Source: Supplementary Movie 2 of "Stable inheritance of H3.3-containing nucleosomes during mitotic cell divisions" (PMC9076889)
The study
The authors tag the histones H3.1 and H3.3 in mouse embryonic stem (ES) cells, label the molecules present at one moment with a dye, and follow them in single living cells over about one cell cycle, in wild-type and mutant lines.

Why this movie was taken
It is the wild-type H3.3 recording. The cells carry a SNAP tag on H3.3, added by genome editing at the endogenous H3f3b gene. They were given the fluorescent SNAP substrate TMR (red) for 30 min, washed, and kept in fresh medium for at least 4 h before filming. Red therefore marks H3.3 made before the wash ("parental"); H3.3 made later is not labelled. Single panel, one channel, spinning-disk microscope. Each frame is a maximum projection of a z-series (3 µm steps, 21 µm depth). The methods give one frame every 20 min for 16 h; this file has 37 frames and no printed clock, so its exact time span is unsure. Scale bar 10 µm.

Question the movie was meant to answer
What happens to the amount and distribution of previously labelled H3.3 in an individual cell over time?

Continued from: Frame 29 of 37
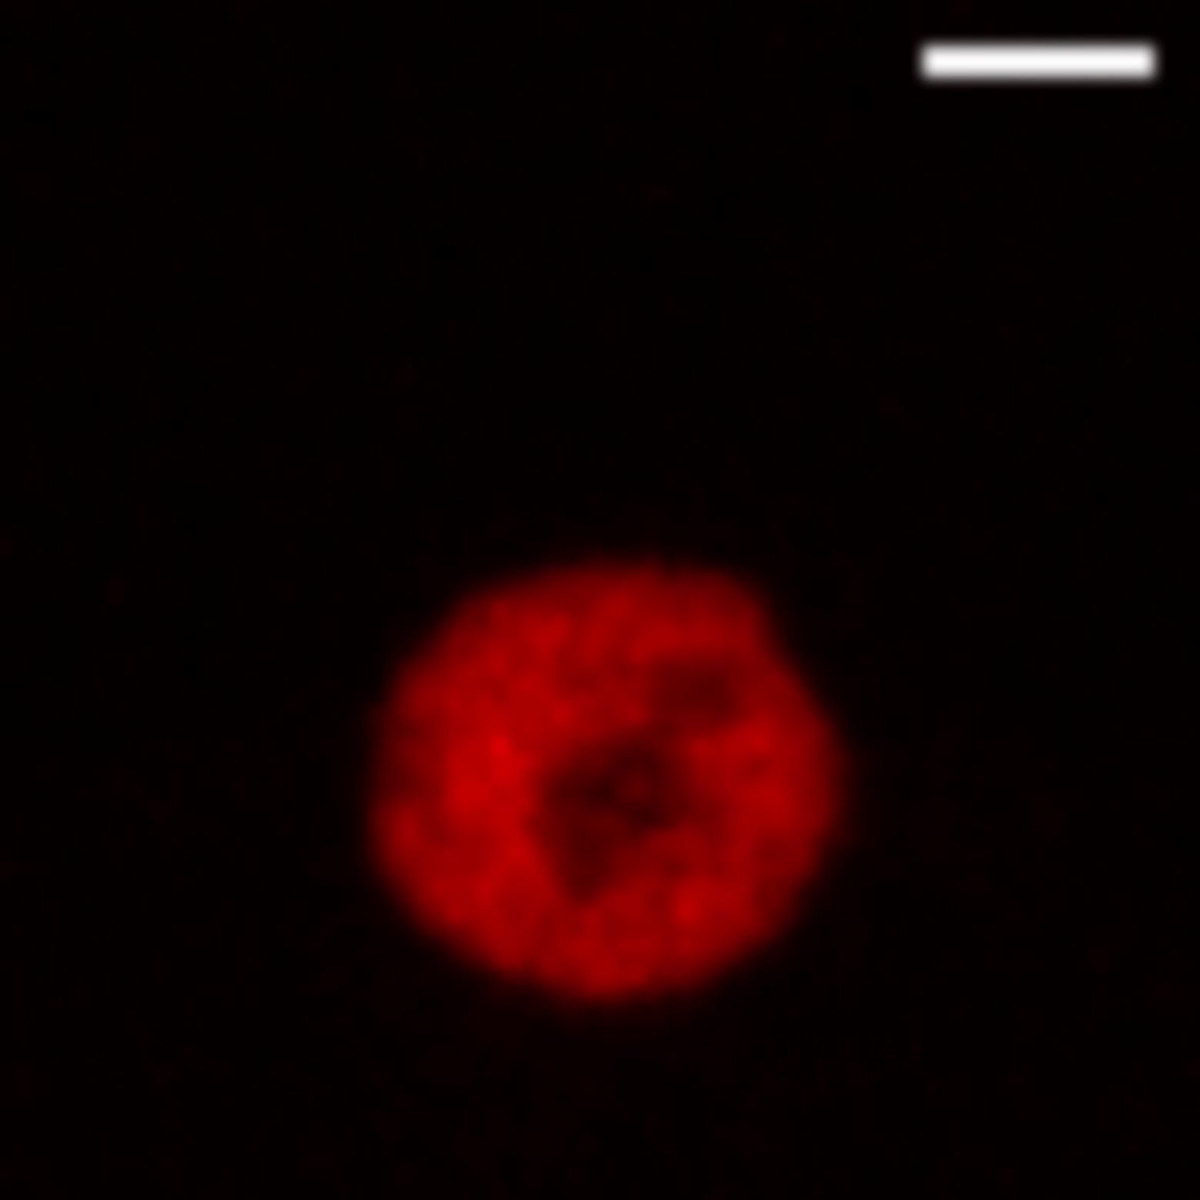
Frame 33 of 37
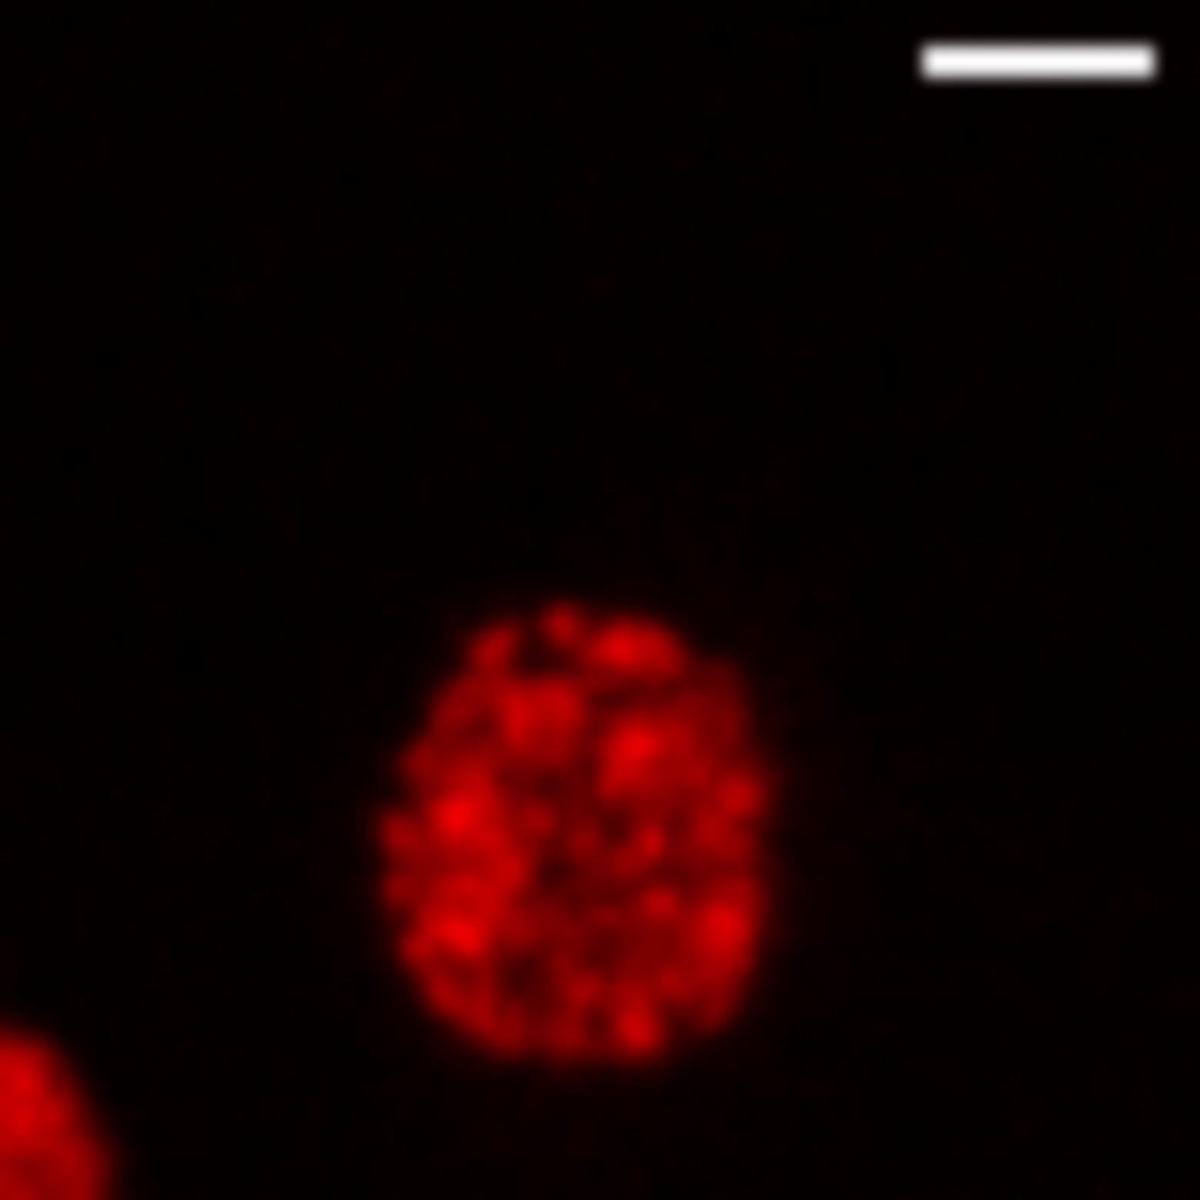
The cell enters mitosis: its chromatin condenses into separate TMR-H3.3-rich clumps and short segments, consistent with late prophase. Before this the nucleus reaches its largest outline, about 21 by 19 µm in frame 31, and briefly notches beside the peripheral nucleolus-like pocket. In frame 32 its edge becomes angular and the pockets less distinct. Within the last step, nominally 20 min, those pockets break up and the chromatin mass shrinks to about 17 by 20 µm, about a tenth less area than in frame 29. In other cells, CDK1-cyclin B activates condensins to compact chromosomes and shuts off rRNA transcription, so nucleoli disassemble. The chromatin still keeps a compact oval outline, but without an envelope marker, breakdown cannot be judged.

Since no new label is available, the brighter clumps mean that existing parental H3.3 has been packed more densely, not gained. Summed signal was still level in the frames before condensation, so the cell carries nearly all the old H3.3 it had at the start into mitosis. Given typical ES-cell timing, the film probably included S phase, and mitotic entry supports reading the slow nuclear enlargement as interphase growth. The neighbour's nucleus, re-entering view, remains uncondensed.

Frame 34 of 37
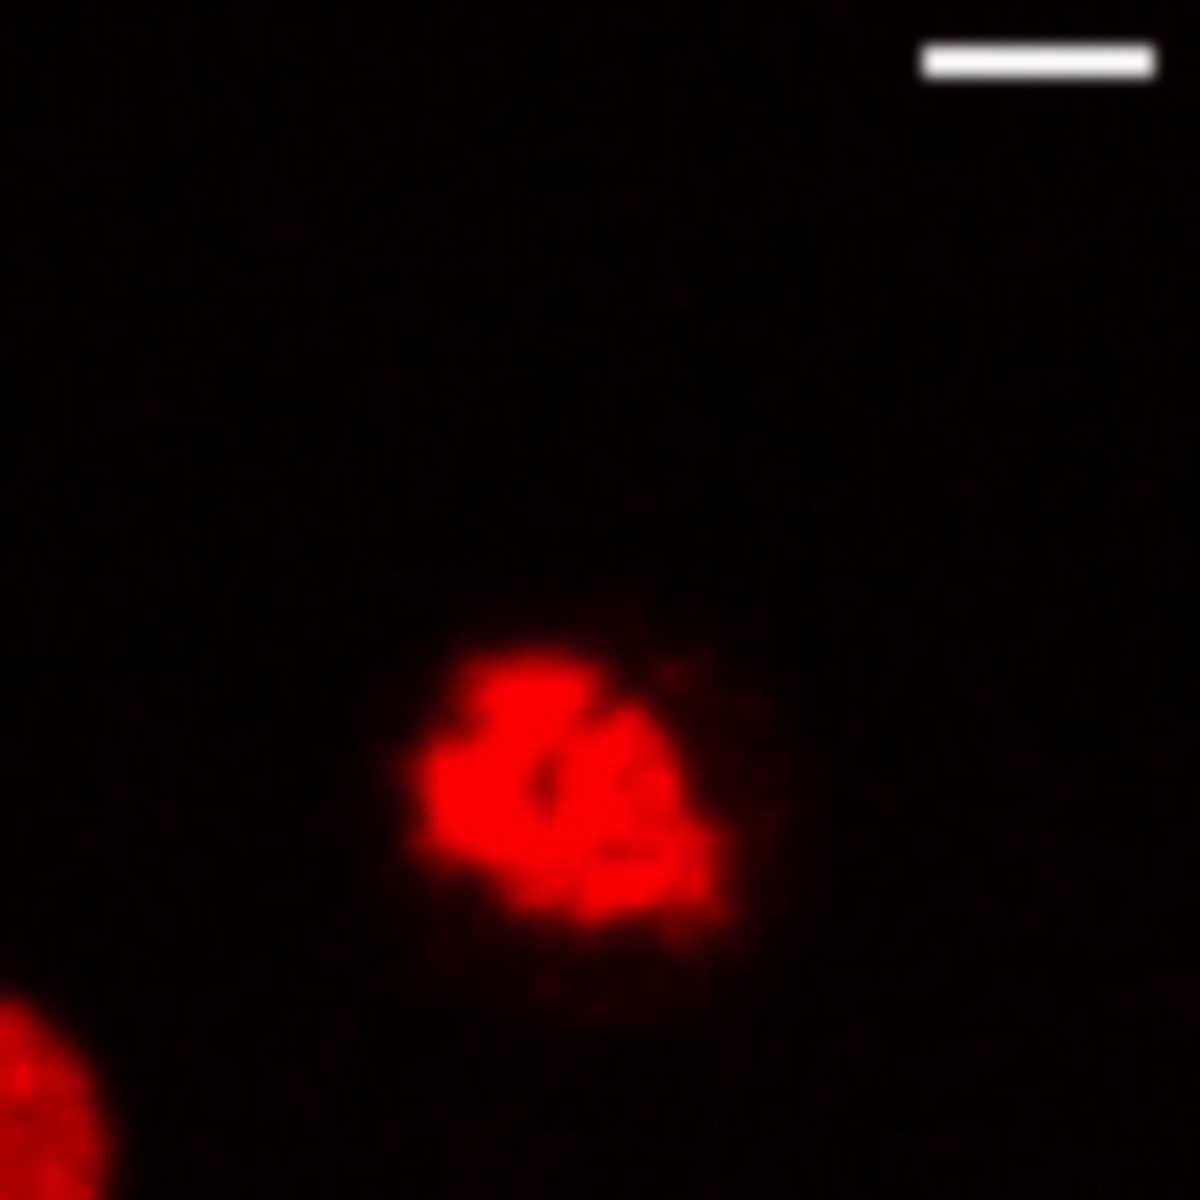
The cell moves from late prophase into prometaphase, or an obliquely viewed early metaphase, gathering its condensed chromosomes into one compact mass. The clumps once spread around the nuclear periphery now form an irregular rosette about 15 by 10 µm, less than half the previous projected area, with a small H3.3-poor hole near its centre. Rosettes like this form in other cells when microtubules capture kinetochores and chromosomes ring the spindle. The ragged projecting corner may hold unaligned chromosomes.

The smooth nuclear outline is gone, and faint TMR signal surrounds the mass over roughly 18 µm, extending unevenly. This fits envelope breakdown releasing a small unbound H3.3 pool into a rounded cell, though glare from brighter chromosomes contributes.

TMR-H3.3 brightens sharply while the interphase neighbour stays similar, so packing, not illumination, is the likely cause. Most parental H3.3 evidently remains on mitotic chromosomes, but saturation prevents judging its total.

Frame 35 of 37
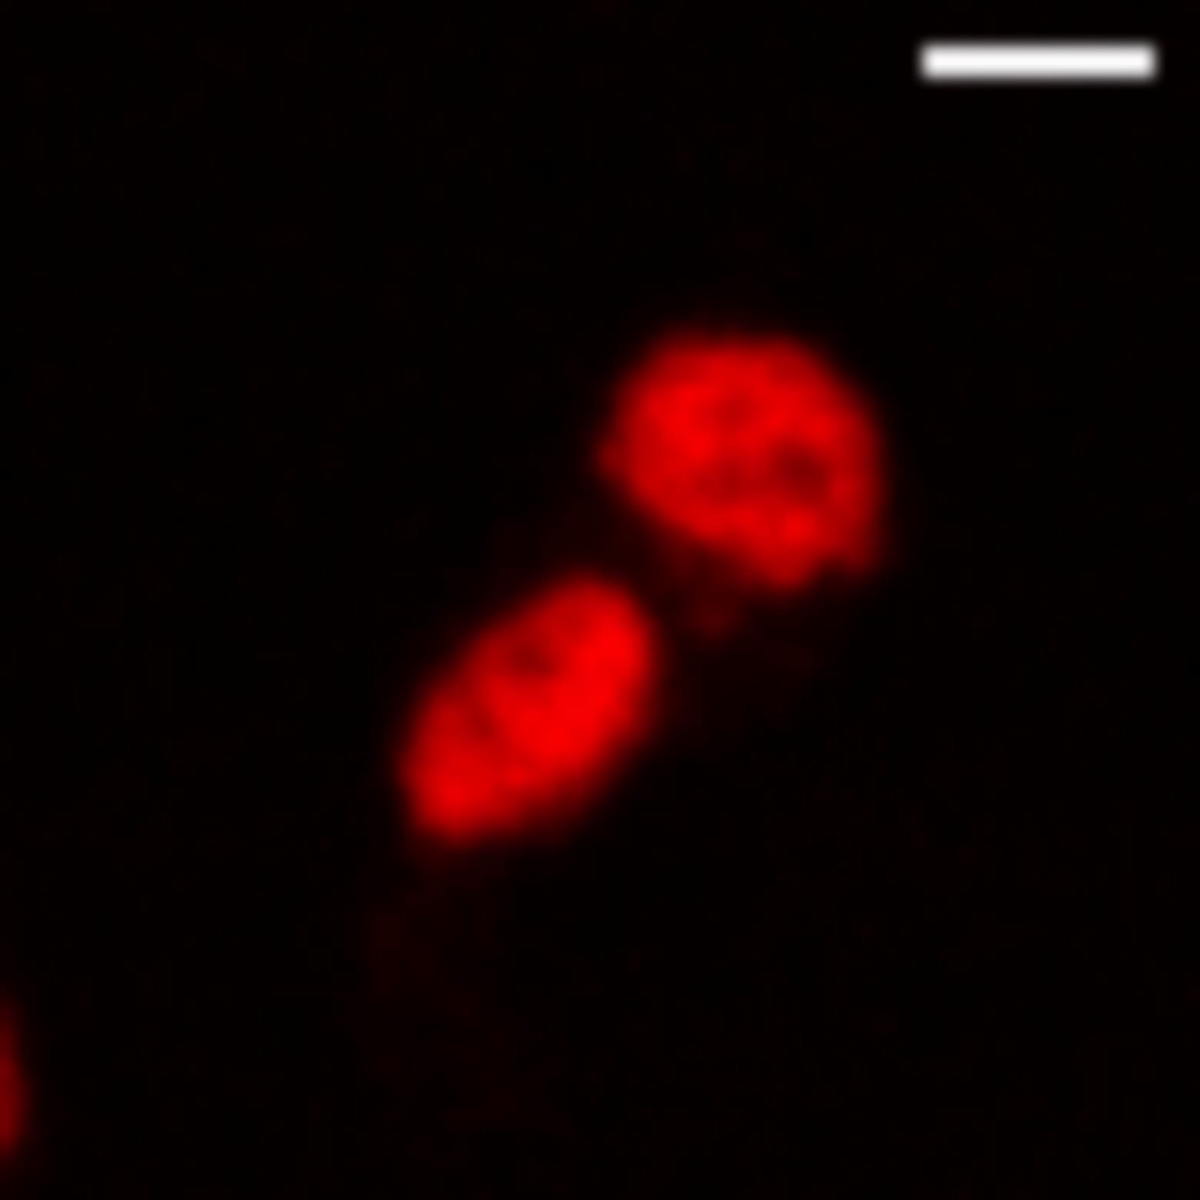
The cell has divided, and both daughters have inherited substantial parental H3.3. Anaphase fell between frames, so the single chromosome mass is now two separate nuclei with centres about 14 µm apart. Their midpoint lies about 10 µm from the mother's place while the neighbour barely moves, so the dividing cell itself shifted. In other cells, cohesin cleavage lets the spindle part sister chromatids, and PP2A and PP1 then reverse CDK1 phosphorylation so chromatin loosens and envelopes reform. The mottled TMR-H3.3, smoother edges and new H3.3-poor pockets, probably early nucleoli, fit late telophase or early G1.

One daughter nucleus is rounder, about 12 by 10 µm; its sister is narrower, about 13 by 8 µm, and a little brighter at its peak. Mean brightness differs by only about 3%, and summed signal splits roughly 53 to 47, so inheritance looks close to equal within the limits of a maximum projection. Falling brightness since frame 34 mainly reflects unpacking, not loss.

The disc of faint signal around the mitotic chromosomes is gone, and what remains lies mainly beside the cleft between the nuclei and behind one of them. Re-import of an unbound H3.3 pool as envelopes reform would explain this. A weak spot between the nuclei could be residual dye or, less likely, stray chromatin.

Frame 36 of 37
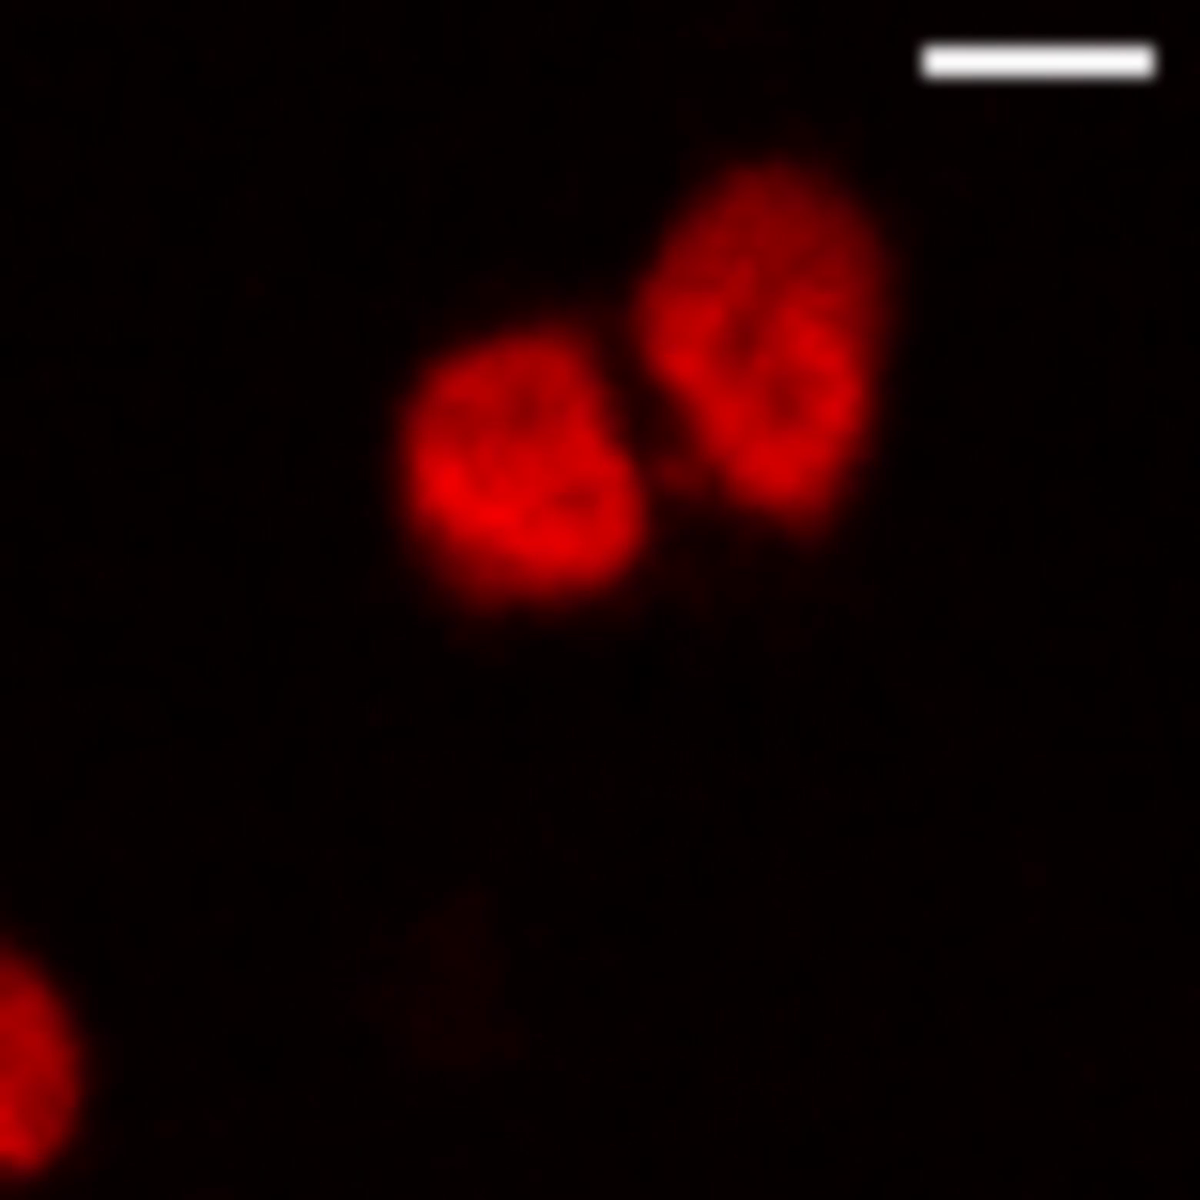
Both daughters are progressing into early G1, probably re-spreading on the substrate as their chromatin loosens. Their nuclei gain about 15% in combined projected area. The narrower one fills out to about 12 by 10 µm, while its sister lengthens to about 14.5 by 10 µm. Nuclear import and further decondensation probably drive this expansion, though flattening contributes.

TMR-H3.3 dims in both as the same inherited histone spreads through larger nuclei, with summed signal unchanged, so loss need not be invoked. The sister that lengthens dims more, by about 17% against 9%, so the two now look less alike than in frame 35. Their summed signals still split about 52 to 48, which favours uneven decondensation or spreading over unequal inheritance. The sister's dimmer outer end may reflect tilt.

One daughter moves about 10 µm and the other about 5 µm the same way, ending closer together, while the neighbour moves differently. Active cell movement must therefore contribute. The weak spot between them travels along, fitting cell-associated dye, possibly in the intercellular bridge. The faint patch that trailed one daughter in frame 35 stays behind, so it is probably debris, cytoplasm left on the substrate or another cell.

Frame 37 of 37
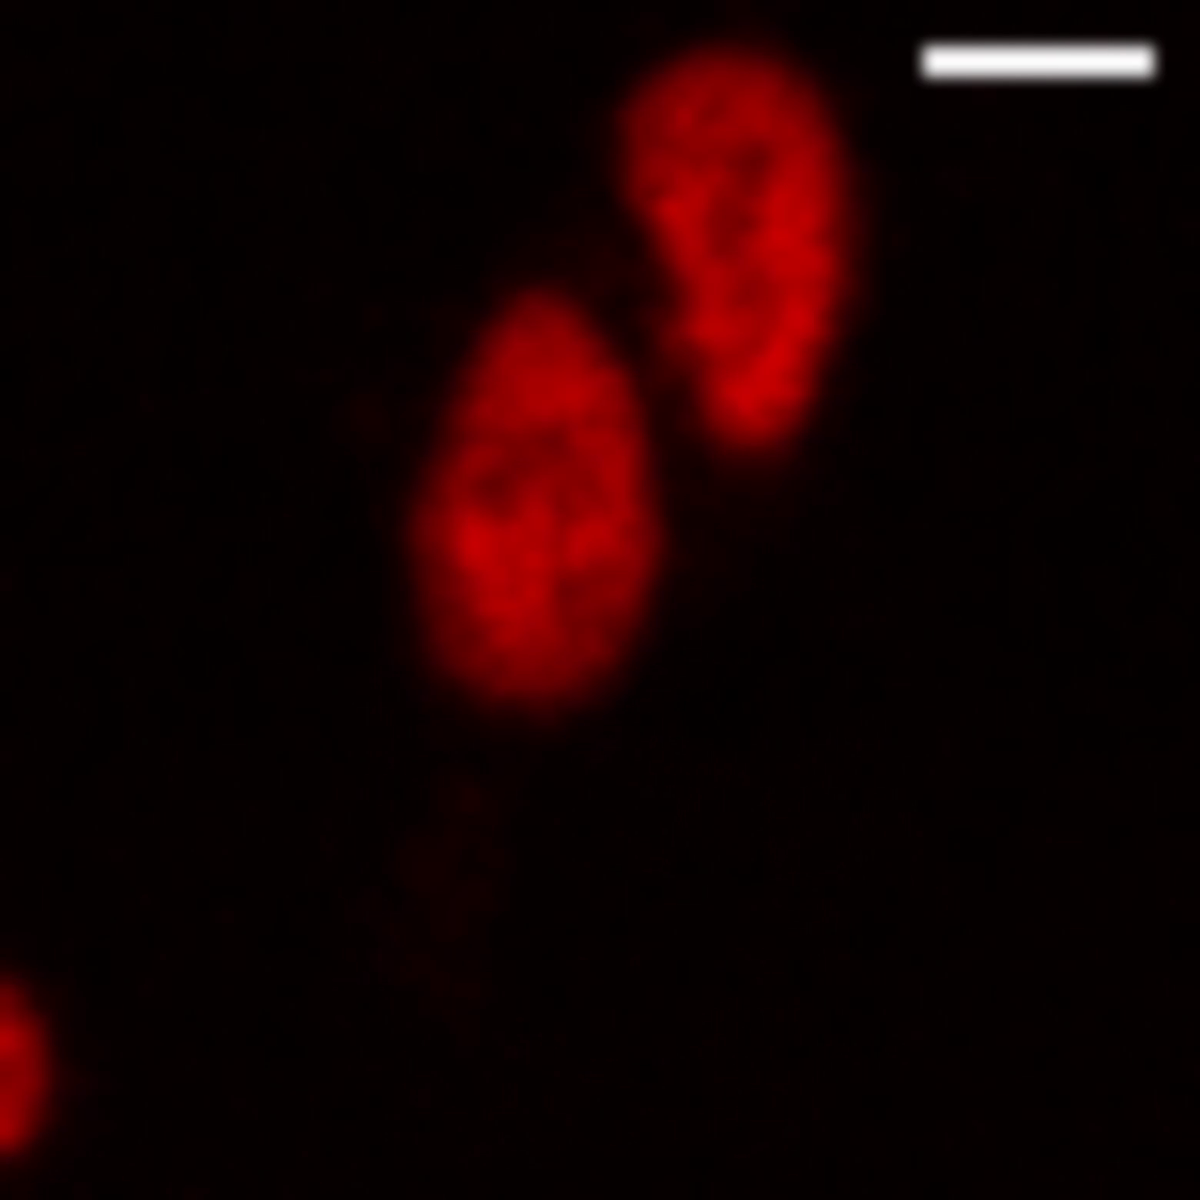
Both daughters continue through early G1, and their nuclei keep expanding and elongating as chromatin loosens and the cells probably spread. The previously compact nucleus lengthens from about 12 to 17 µm at similar width and gains about 40% in area, while its sister reaches about 17 by 9 µm with a gain of about a tenth. Their tapered ends lie side by side, so cytoskeletal pull or mutual contact may shape them. The nuclei shift in opposite directions, by about 5 and 2 µm, so stage drift alone cannot explain it. The H3.3-poor pockets fit rebuilding nucleoli.

TMR-H3.3 dims most in the nucleus that expands most, by about a fifth, supporting dilution over loss, though tilt could contribute. The spot between the daughters is reduced to a faint shoulder beside one nucleus, leaving its identity open.

The film ends with parental H3.3 carried through mitosis and spread through both daughter nuclei at similar brightness. Their summed signals are almost equal, and together they reach roughly 95% of the mother's interphase value, so the label was divided about in half with little detectable loss. Turnover of a few percent still needs summed z-stacks and a bleaching control.

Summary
Parental H3.3, dye-labelled before filming, sits in nucleosomes that transcription and remodelling can evict; chaperones recycle some, and new unlabelled H3.3 replaces the rest. At division, whatever remains is shared between daughters. At a nominal 20 min per frame (uncertain), the cell stays in interphase for about 10.5 h. Its nucleus enlarges from about 17 by 13 µm (frame 1) to 21 by 19 µm (frame 31, 10 h), while stretching, recoiling and rotating. TMR-H3.3 dims per area in step with this enlargement, so its summed brightness stays level, and it remains throughout uncondensed chromatin, mostly sparing the putative nucleoli. Chromosomes condense by frame 33 (10.7 h) and gather into a compact mass by frame 34 (11 h). By frame 35 (11.3 h), two separate nuclei have inherited parental H3.3; anaphase fell between frames. They expand and elongate in early G1 until 12 h. S phase probably occurred: in the paper's geminin-marked wild-type H3.3 cell (Supplementary Movie 16), geminin becomes visible roughly 30 frames before mitosis, about the length of interphase filmed here. Cytoskeletal forces probably drive the interphase shape changes.

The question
The movie answers largely. Projected area rises about 1.6-fold between frames 1 and 29 while mean brightness falls to about 0.65 of its start, so the summed signal changes by only a few percent. Dilution through a growing nucleus explains the dimming; eviction and bleaching together must be small. The same measure falls about 15% in the Mcm2-2A + Pole4 mutant (Supplementary Movie 15) and stays level or rises slightly in another wild-type H3.3 cell, so a sizeable loss would have shown. The daughters end with nearly equal sums, together about 95% of the mother's. H3.3 stays broadly distributed, and transient bright patches mark no stable retention site. Retention is compatible with local turnover: in ES cells, H3.3 exchanges fast at enhancers (PMC4965263) but little in heterochromatin and repeats (PMC10293259), and fast-exchanging molecules may have left during the chase before filming. Early saturation, maximum projection, unseen nuclear height and unmeasured bleaching leave losses of a few percent, or loss masked by flattening, unresolved. Summed z-stacks with a fixed-cell bleaching control would settle them.

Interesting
1. The nucleus turns within the cell, including about 70 degrees over frames 25–27, carrying both putative nucleoli and an envelope dent. Earlier turns partly or fully reverse (13–19). This suggests fluctuating, unbalanced motor force on the envelope. I am fairly confident of rotation, but not its cause. Lamin and centrosome markers, with acute dynein or myosin II inhibition, would test it.

2. The nucleus stretches and recoils within one or two frames (4–6, 21–23) without visible H3.3 loss, suggesting an elastic nucleus under fluctuating load. Undifferentiated mouse ES cells lack the perinuclear actin cap of somatic cells (PMC3344930), which may leave the nucleus freer to deform. Shape change is certain; elasticity is moderately likely, because roll or tilt could mimic it. Fast 3D imaging with an envelope marker, plus actomyosin or LINC-complex disruption, would separate them.

3. The central H3.3-poor pocket enlarges from about 8 to over 20 µm² between frames 8 and 27, a larger relative gain than the nucleus makes, and breaks up as chromosomes condense. Nucleolar growth before mitosis could explain it. Confidence is low to moderate, because roll, focus or overlap of pockets could contribute. A nucleolar marker such as fibrillarin or nucleophosmin, with acute RNA polymerase I inhibition, would test it.

